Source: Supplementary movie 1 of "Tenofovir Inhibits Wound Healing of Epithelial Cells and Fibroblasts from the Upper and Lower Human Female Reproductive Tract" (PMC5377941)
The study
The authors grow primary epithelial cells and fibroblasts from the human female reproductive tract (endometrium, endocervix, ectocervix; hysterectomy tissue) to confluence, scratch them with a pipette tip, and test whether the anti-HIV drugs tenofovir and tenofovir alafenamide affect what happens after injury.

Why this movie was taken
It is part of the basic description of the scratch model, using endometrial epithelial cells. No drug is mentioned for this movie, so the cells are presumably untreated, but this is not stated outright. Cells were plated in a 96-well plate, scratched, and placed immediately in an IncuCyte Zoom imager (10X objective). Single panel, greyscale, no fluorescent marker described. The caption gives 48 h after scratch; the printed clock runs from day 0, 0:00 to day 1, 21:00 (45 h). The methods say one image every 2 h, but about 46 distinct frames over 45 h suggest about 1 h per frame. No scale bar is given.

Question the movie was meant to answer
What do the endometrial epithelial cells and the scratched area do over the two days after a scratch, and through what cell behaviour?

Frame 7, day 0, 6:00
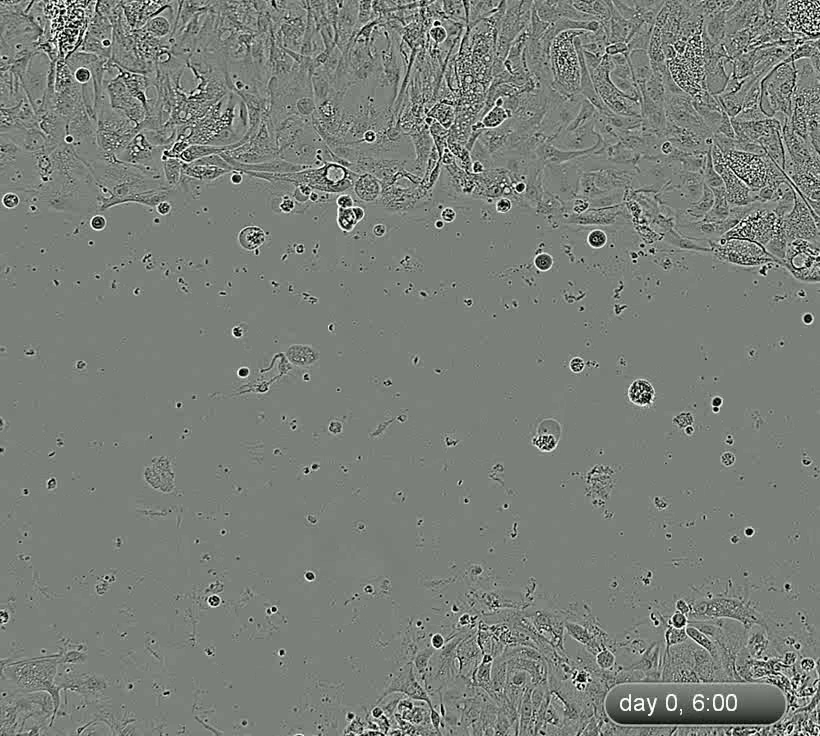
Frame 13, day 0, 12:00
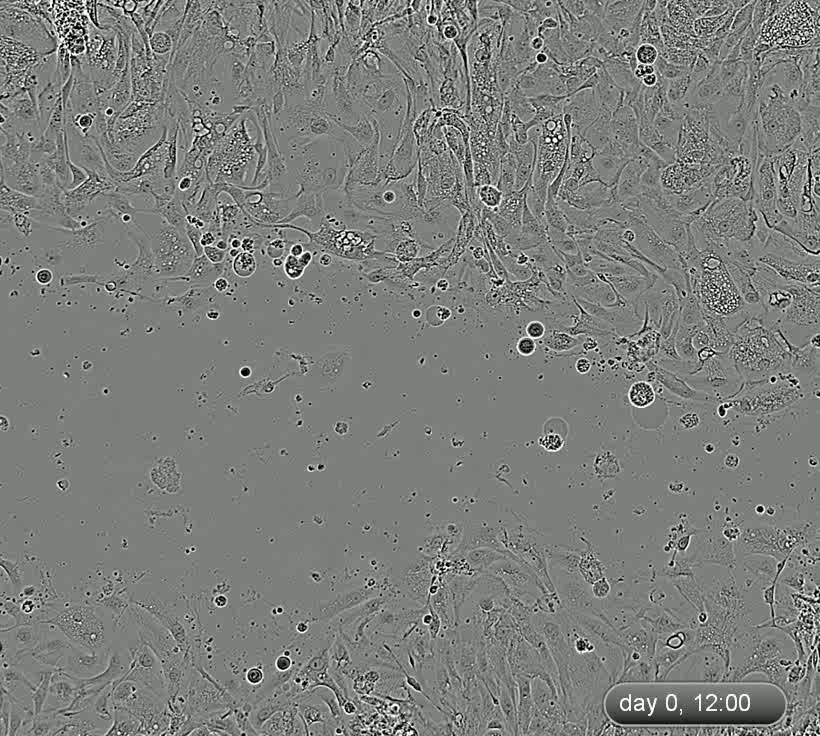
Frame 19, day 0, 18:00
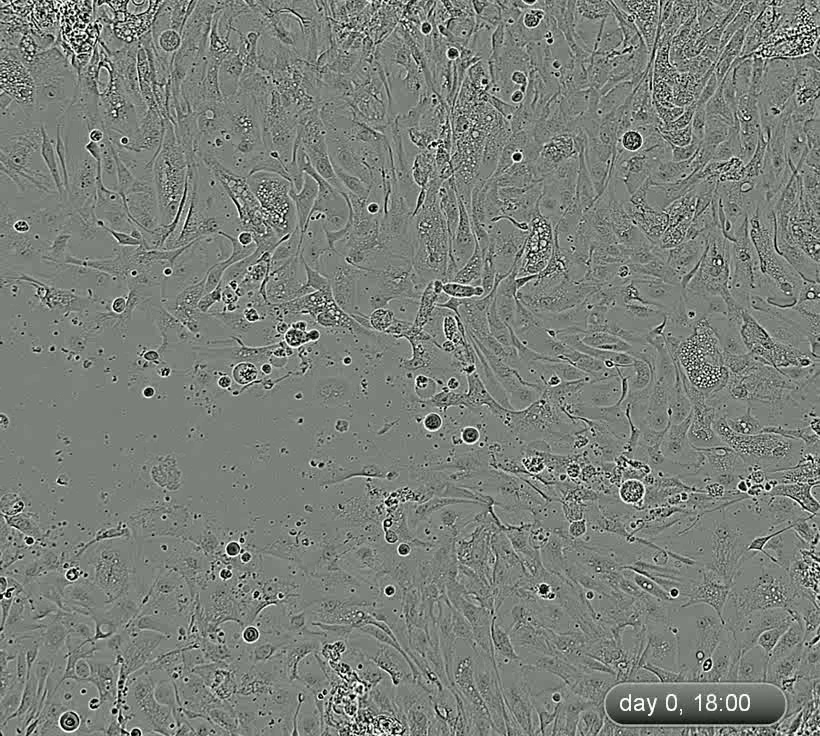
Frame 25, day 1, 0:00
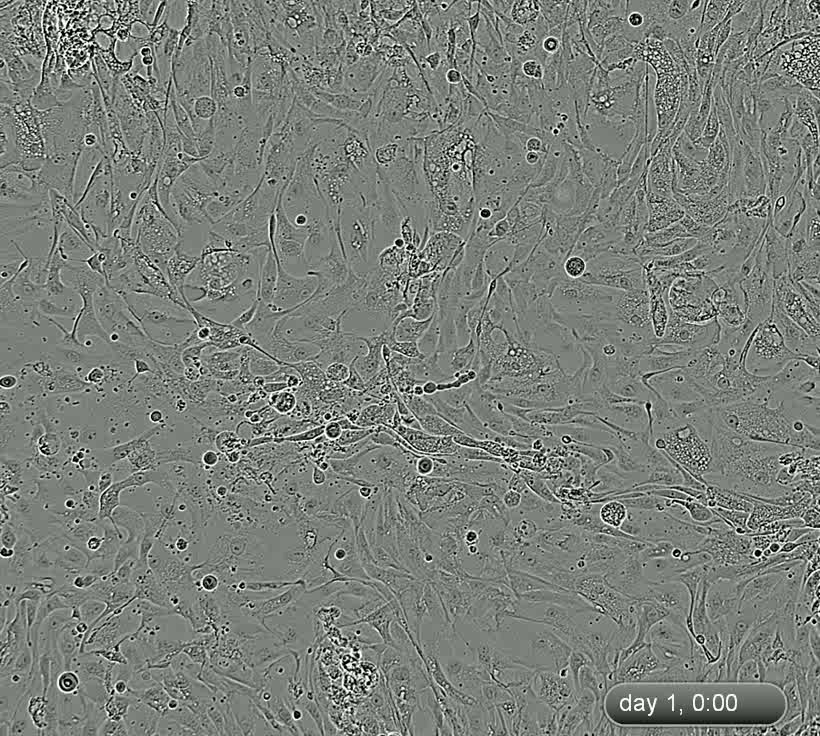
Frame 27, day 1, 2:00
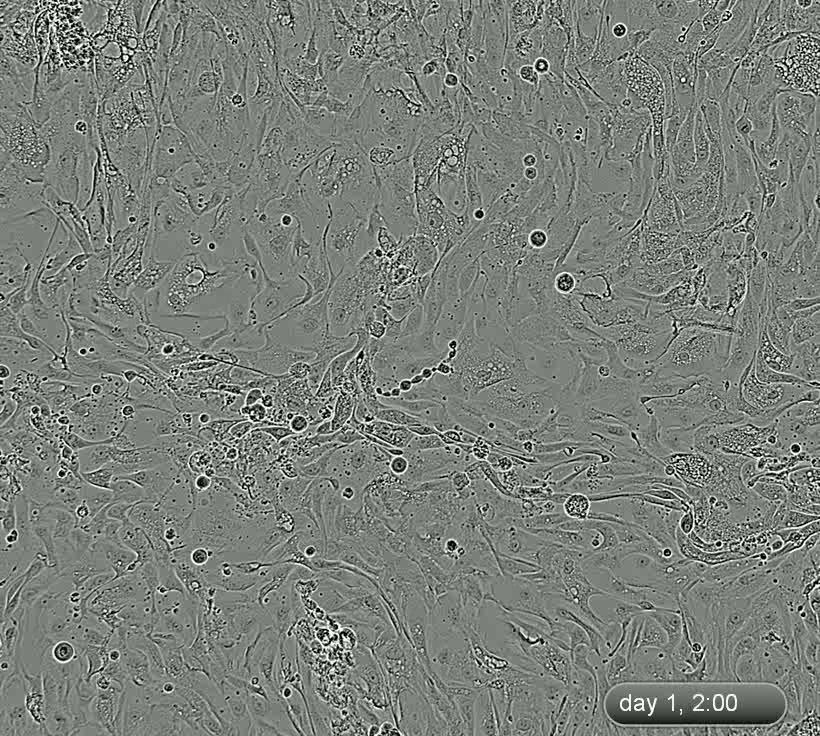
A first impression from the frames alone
One round cell records a sharp switch from inward advance to flow along the seam, starting about 1-3 h after most of the wound has closed. Seen: the cell is absent early and appears by frame 6. It sits almost still on bare plastic until the main margin reaches it around frame 13, is then carried nearly straight inward until about frame 19, and drifts slightly. It pauses or slips back around frames 22-26. It then turns and slides toward the last flank at roughly a diameter per hour, beginning between frames 26 and 28, while that flank is finishing closure. The pace later about halves, quickens briefly at frames 41-43 and fades. Inference: the abrupt onset suggests tissue being drawn toward, or released into, the last-closing region. The flow lasts some 15 h after the visible gap is gone, so an open gap alone does not explain it; retained polarity or incomplete contact inhibition could. The earlier notes describe the flow but not this onset or the pause.

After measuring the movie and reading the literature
Healed cell sheet keeps sliding along its seam
In one movie of a scratched layer of human womb-lining cells, a round cell on the healing line pauses, slips back, then drifts sideways for about 20 hours towards the part that closed last; three of five other tracked bodies also drift that way, at least one from hours earlier, so it is not one sudden switch of the whole tissue.

Not tested: whether closure causes the flow, by what force, and whether it repeats. Only one movie runs long enough after closure, and the other closing movie, with 4-5 h left, shows seam bodies separating without coherent flow by eye.

A large round cell settles on bare plastic in the scratch by frame 6, hardly moves until the upper margin reaches it at about 13, and is carried inward at up to 26 px/h until 19. Its later path largely survives measurement, with a warning: the stage jumps by up to 15 px, and after frame 19 it can only be removed against far-field tissue. That reference disagrees with whole-image correlation by 10-12 px at three steps, so slopes over several hours count more than single steps.

The cell slips right over frames 22-26 (+11 px/h), then travels left at 24-25 px/h until 33, about a diameter per hour. It slows to 13, perhaps quickens at 41-43, and fades to 8. The halt at 27-28 is mostly stage shift.

One sharp tissue-wide switch is not supported. Bodies A and B, nearer the open left flank, moved left while the round cell slipped right; a vacuolated sheet cell farther right turned only at about 28. Nor does onset come 1-3 h after most closure: open area was 3.8% at frame 20 against 65% at the start. It does coincide with loss of the last open patch on the left, frames 26-28.

Of six tracked bodies, four drift clearly left after closure, one weakly and one not. Nearest-first order holds in four of four seam bodies by eye, but hinge fits put the changes in A and B elsewhere, and the round cell had already stepped left at 19-21. I therefore hold that order lightly.

The pause may be local: the cell arrives with the upper sheet, appears on the lower side of the seam strand at 23-25 and is back at it by 26. Its restart may record attachment to moving tissue.

Sideways tissue motion is shown by one sheet cell and the sliding seam strand; patches beside the round cell were too few to prove it is carried. Tissue moving toward the last-closing flank is my preferred reading; ordinary swirling is a serious rival.

The paper uses the movie for migration versus proliferation and plots closure and resistance; Figs 2 and 4-6 were not opened. PMC3435317 already treats motility after closure and reports deceleration. Only direction along the seam, in one field, remains new.

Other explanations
1. Ordinary swirling of a confluent elongated-cell sheet, closure being coincidental (about 30%): one event cannot separate coincidence from cause, and movie 2 shows no matching flow.
2. Hand-over between sheets as main cause of this cell's pause and abrupt restart (about 25%, compatible with either flow reading). It arrives with the upper margin, sits at the seam strand at 20-22, is on its lower side at 23-25 and back at the strand from 26. For: A and B did not pause. Against: the vacuolated upper-sheet cell also turns, at about 28.
3. Loose cell rolling or drifting in medium (about 10%): against it, a tail-like attachment at 25-34 and shared direction with the sheet cell; not excluded for single steps.
4. Stage jitter for the whole pattern (<5%): it alters single steps by 10-12 px, but not about 350 px net travel or opposite motion of simultaneously tracked bodies.
5. Bulk drift of the field: unlikely, as body G and far-field tissue show little net sideways motion; far-field motion was itself the reference, so this is not fully independent.

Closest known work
PMC3435317 (opened passages), the nearest: splits scratch healing of DA3 cells into before contact, contact to full closure and after closure, with direction-resolved velocity maps. Untreated cells all decelerate after closure; with HGF/SF front cells halt and distant cells slow gradually, and motion spreads layer by layer. Same: residual motility after closure, fading. Left as new: only the sideways direction along the seam toward the last flank, in one field.
PMC4799373 (opened passages): fibroblasts migrate tangentially along a wound edge, but in 3D collagen, during closure, both directions.
PMC8636475 (opened passages): same laboratory, endometrial epithelial scratch in IncuCyte to 48 h; wound density and TER, no flow in the passages read.
PMC7075903 (abstract only): swirl-like velocity correlations in confluent epithelial monolayers, the ordinary rival.
PMC7008250 (abstract only): zippering of neural tube fusion; not post-closure flow.

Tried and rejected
Adaptive template tracking of the round cell lost it at frame 16 and was discarded; replaced by a ring filter around by-eye positions (its check picture was not produced, the script stopped on an error). Whole-image correlation finds static debris clearly only to about frame 20. Block motion estimates failed in most of the seam after frame 25, so by-eye landmark bodies were used. Patches around the round cell were too few to prove co-motion, and some disagreed with it (e.g. 21-22 and 34-35). Hinge fits did not support the by-eye onsets of A and B. Movie 2 seam sectors gave too few matches. Eight of ten literature searches used; none returned seam flow after closure.

